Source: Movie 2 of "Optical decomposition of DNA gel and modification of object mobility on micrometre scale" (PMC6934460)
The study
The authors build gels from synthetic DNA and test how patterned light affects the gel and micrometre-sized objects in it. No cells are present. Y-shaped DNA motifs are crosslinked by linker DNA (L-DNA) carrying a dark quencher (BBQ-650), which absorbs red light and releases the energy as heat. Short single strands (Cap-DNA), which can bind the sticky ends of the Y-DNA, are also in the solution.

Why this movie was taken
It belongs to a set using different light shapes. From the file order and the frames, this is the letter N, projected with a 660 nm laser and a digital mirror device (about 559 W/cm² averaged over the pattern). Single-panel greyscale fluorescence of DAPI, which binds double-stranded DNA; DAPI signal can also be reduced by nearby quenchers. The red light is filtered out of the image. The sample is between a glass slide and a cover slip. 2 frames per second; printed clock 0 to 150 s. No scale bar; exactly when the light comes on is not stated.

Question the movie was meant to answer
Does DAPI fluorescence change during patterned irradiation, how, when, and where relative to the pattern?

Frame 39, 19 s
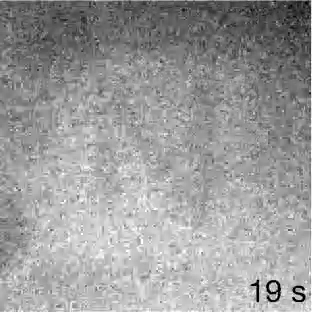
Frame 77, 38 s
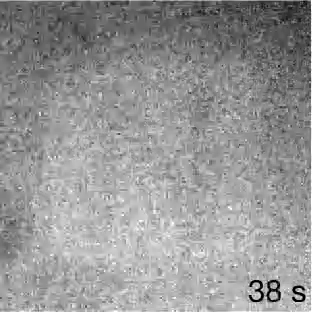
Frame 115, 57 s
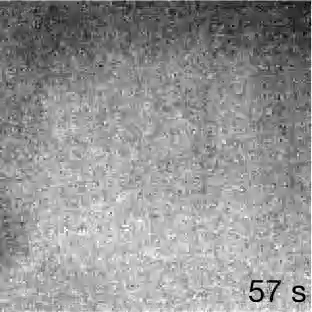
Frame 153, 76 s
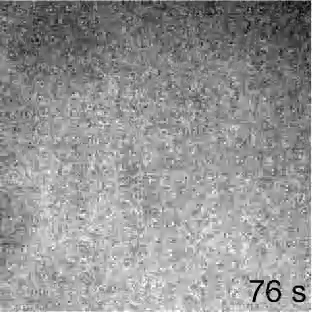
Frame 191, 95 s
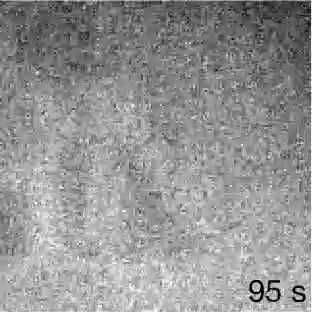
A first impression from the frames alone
The projected light is probably a lit square with an unlit N. Seen: the response fills a square that includes the strips beside both uprights, both wedges and the band below the feet, and ends in a flat lower border. That gel responds earlier and more strongly in both directions than the strokes. Inference: the letter is spared gel and not the irradiated part. Strand diffusion or heat from lit strokes should instead give soft margins following each stroke. This matters because a bright final N could be misread as a gain in the lit area: the strokes end about 5% below their own start.

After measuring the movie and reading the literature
The bright N is the unlit part
The red light fell on a square around the letter, not on the letter itself, so the N that stays bright is gel that was spared; the source paper shows this with a direct picture of the light.

Is the N that remains bright in this DNA gel the part hit by red light, or the part spared? It is the spared part, and the paper already shows this.

The decisive test is a direct image of the light, which the first reader asked for. Figure 4b is that image: a bright square with a dark N. All 4 of 4 patterns (D, N, A, apple) are squares with a dark shape, and Figure 4j plots light low in the strokes. The text says fluorescence was low where light was intense, after first rising there.

The movie agrees in geometry. Dividing by the first seconds reveals a square block that brightens and then darkens, with the letter standing out because it changes less. Six of six regions around the letter end below their start (0.70-0.90), and neither of two strokes does. Measured within each frame, the surround/stroke ratio climbs to 1.067 at 20-30 s and falls to 0.751. A spared shape appears in 3 of 3 other pattern movies, and the early rise in the ratio also repeats in 3 of 3.

Several measurements go against the first reader's details or limit what the movie alone proves. Lit gel does not start to rise earlier: the half-rise is 10.5 s in both places. The lower border is not distinctively sharp: late edge widths are 4.3 px there and 5.7-7.3 px at strokes, and early stroke edges are sharper than the block border. Strokes do not reliably end 5% below their start: the value runs from 5% below to 8% above, depending on baseline and reference. The test of whether the early map mirrors the late N against shifted copies is clear for D and A, marginal for N and fails for the apple. Unlit strokes brighten by 7-11% within 30 s, and gel outside the top also rises, so response to light is not confined cleanly to the lit area.

The cause is untested here. The authors propose that quencher strands leave, then the gel decomposes and disperses; their tube experiment supports less quenching, with overlapping error bars.

The nearest other paper, from the same group (PMC5830774), used light to form such gel, so lit areas became brighter. That makes the polarity easy to misread, but nothing about it is left as new. The conclusion is right, some supporting details are wrong, and the finding is ordinary.

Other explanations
(1) Lit N with heat or strands spreading from the strokes: contradicted by the direct light image and by the larger change away from the strokes; timing does not help exclude it. Below 1%. (2) Whole square lit, N protected otherwise: contradicted by the dark N in Fig. 4b. Below 1%. (3) Display scaling or flicker: flicker is 4-5%, but within-frame ratios go 1.067 to 0.751 with errors of 0.002-0.003; rejected. (4) Fixed shading: pattern absent at baseline and changes sign; rejected.

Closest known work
PMC6934460 (source, opened in full): same result, light imaged directly; nothing about polarity is left as new. PMC5830774 (opened by passages): same group; patterned light with a quencher FORMS a DAPI-stained DNA gel, so lit areas become brighter, with a dark centre at high power and long exposure and gel spreading beyond the spot. It differs in reaction direction and in using lit spots, not a dark letter.

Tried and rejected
Sharp border as proof; 5% stroke loss; earlier onset in lit gel; shifted-mask test as strong proof (marginal in N, fails in apple). Direct test of the light by reprojecting a reverse mask cannot be run here. Three literature searches found nothing closer than the group's 2018 paper.

